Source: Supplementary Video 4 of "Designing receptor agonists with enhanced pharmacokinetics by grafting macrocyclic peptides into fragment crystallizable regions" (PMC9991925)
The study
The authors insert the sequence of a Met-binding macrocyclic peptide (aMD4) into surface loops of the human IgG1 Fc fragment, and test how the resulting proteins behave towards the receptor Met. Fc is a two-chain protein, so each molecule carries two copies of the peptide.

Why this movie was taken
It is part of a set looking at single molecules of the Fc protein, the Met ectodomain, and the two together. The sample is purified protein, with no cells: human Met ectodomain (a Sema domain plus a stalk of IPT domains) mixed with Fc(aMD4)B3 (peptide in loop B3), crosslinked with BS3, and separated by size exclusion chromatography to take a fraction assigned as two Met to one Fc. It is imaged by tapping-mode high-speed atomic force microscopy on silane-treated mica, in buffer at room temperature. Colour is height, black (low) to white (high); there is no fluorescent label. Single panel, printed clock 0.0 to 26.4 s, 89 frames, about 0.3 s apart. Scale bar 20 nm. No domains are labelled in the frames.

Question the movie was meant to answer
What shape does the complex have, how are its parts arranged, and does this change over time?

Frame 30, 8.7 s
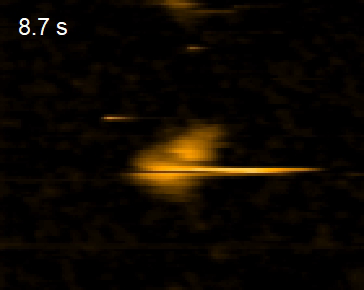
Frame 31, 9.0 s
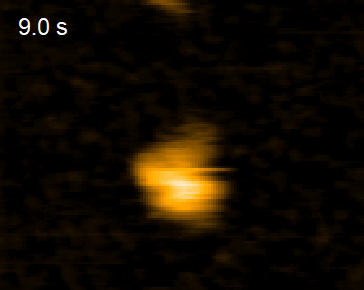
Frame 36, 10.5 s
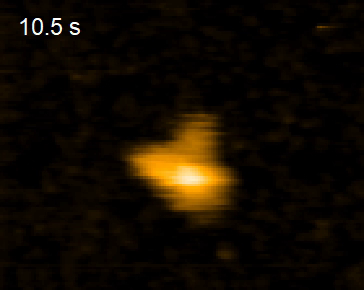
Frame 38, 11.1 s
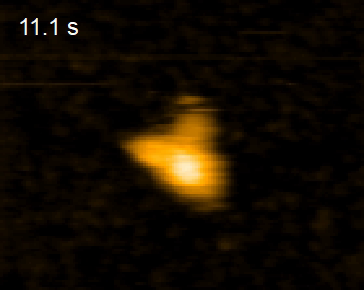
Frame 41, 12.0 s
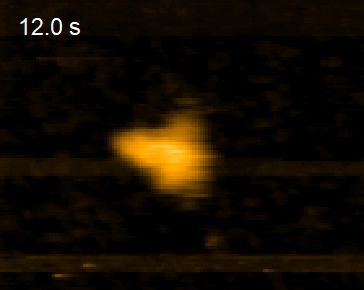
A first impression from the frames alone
Both large rearrangements may begin before the long streak, so the streak could follow the motion and not cause it. Each image is built line by line, so a frame holds timing finer than 0.3 s. At 8.7 s the tall core and the flank opposite the arm are already missing on the side of the streak toward the arm. A separate short streak lies near that vanished flank, level with the body's former edge. At 18.0 s the cleft below the arm is already visible on the arm side of the long streak. If the slow scan runs from the arm toward the rounded lobe, the structural change came first and the streak may be the tip hitting a loosened or raised domain. If it runs the other way, a tip trigger remains favoured. The scan direction is not given, so the summary's view that the tip probably triggered both shifts is less secure than it looks. The short streak could also be an earlier tip event that started the first shift.

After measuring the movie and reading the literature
First shift coincides with tip streak, not before
In one of the two shape changes examined, the switch from old to new outline falls within about three scan lines of a bright streak, and indirect evidence on scan direction suggests that the altered lines were recorded after the streak; the second change is gradual and its order is undecided.

What cannot be tested comes first: the movie gives no slow-scan direction and no trace/retrace or error channels. Order in time is therefore inferred, and cause is untested.

The first reader noticed altered lines on the arm side of two long streaks and asked whether the Met-Fc complex moves before the streak. The altered lines are real. For event 1, the conclusion that motion came first is not supported; for event 2 it cannot be decided.

Event 1 (1 of 2). Frame 30 is a composite: lines above the streak match the next frame, lines below match the previous frames, and the switch falls in rows 65-67. It is the strongest split among 313 frames in four movies, and the composite fits as well as ordinary consecutive frames. Since the old state comes first, the simplest scan runs from rounded lobe to arm, the first reader's own refuting condition. A downward scan would need two extra reversals. The split score recovers direction in 300 of 300 simulated jumps. The larger real splits, by a cut chosen afterwards, are 3 of 3 upward; edge bands continue upward twice and downward never; and a streak on Fc alone in Video 1 leaves undisturbed lines below and disturbed lines above.

Evidence against is substantial enough to hold this at 0.85. Across all sizes the splits are 8 upward and 6 downward, and Video 3's three strongest are downward. Average and lagged tests are null or lean downward in Video 3. Most edge bands have no continuation.

The core missing from frame 30 was not lost; area recovers in frame 31. It had moved into lines already scanned, a known asynchronous-scan distortion.

Event 2 is gradual. The cleft deepens over frames 60-64, while the whole-molecule change at the streak ranks only 37th of 88. The cleft's drop at 60-61 is nevertheless the third largest, so a link with the streak is possible. No clear precursor was found, but an earlier start is not excluded.

Cause. A tip push is plausible for event 1, because the largest change and the longest streak in the movie share the same lines and part of the motion follows the fast scan. Yet only 1 of 3 episodes with streaks of 30 px or more gave an abrupt lasting shift, and large changes occur without streaks. A domain rising by itself would look similar.

The paper does not discuss this in the passages and figures opened. Tip effects on bound complexes are known. What remains is a caution about this one recording: the 8.7 s shift should not be counted as spontaneous flexibility without the raw data.

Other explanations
1. Downward scan, event 1 already changed before the streak. For: altered lines lie above; Video 3's largest splits go downward. Against: two extra reversals; the old lines match frames 28-29; edge bands and Video 1 frame 20. About 0.12.

2. Spontaneous hop or flip raising a domain under the tip in the same lines, so the streak is a consequence. For: sizeable changes occur without long streaks (80-81, 35-36, 87-88), and long streaks occur without a lasting shift. Against: the movie's largest change and longest streak share the same lines, once. About 0.3.

3. Short streak as trigger. In an upward scan it comes about 20 lines later; similar spikes in frames 26-28 had no such effect. About 0.03 (higher only if the scan is downward).

4. Event 2 began before its streak. Lower-lobe shift 60-61 is -1.6 px, 64th percentile of 58 shifts, median 1.0: no clear precursor, but not excluded. The cleft lines are after the streak in an upward scan; onset may lie anywhere in the preceding frame interval. About 0.4.

5. Real loss of a domain in frame 30. Against: area 799 in frame 31 versus 804 in frame 29. About 0.02.

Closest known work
PMC7496922 (nearest; passages opened): HS-AFM tips disrupt even biotin-streptavidin under gentle scanning. Same: tip effect on a bound protein complex. Differs: binding statistics, not line-level timing of one displacement.
PMC7592071 (passages opened): asynchronous pixels make moving molecules look missing, duplicated or stretched. Same as the missing core in frame 30. Differs: computational correction, other proteins.
PMC10077026 (passages opened): review of asynchronicity and less invasive only-trace imaging. No Met.
PMC7662982 (passages opened): HGF domain motion by HS-AFM; different molecule.
Left as new: only the line-level order in this one recording, a caution and not a biological result.

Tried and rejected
Lagged covariance for scan direction: all intervals include zero; Video 3 absolute change leans downward. Mean split score: null in all movies. Split counts at gain 0.4: 8 up, 6 down, not decisive. Edge-baseline correlations: main 0.07 (CI -0.23 to 0.36), Video 3 0.22 (0.00 to 0.43); mixed in Videos 1 and 2. Rigid registration: ncc 0.92-0.94 translation, 0.95-0.96 with rotation at inconsistent angles, so slide, roll and change of shape cannot be separated. Not possible: raw trace/retrace, error channel, amplitude series.

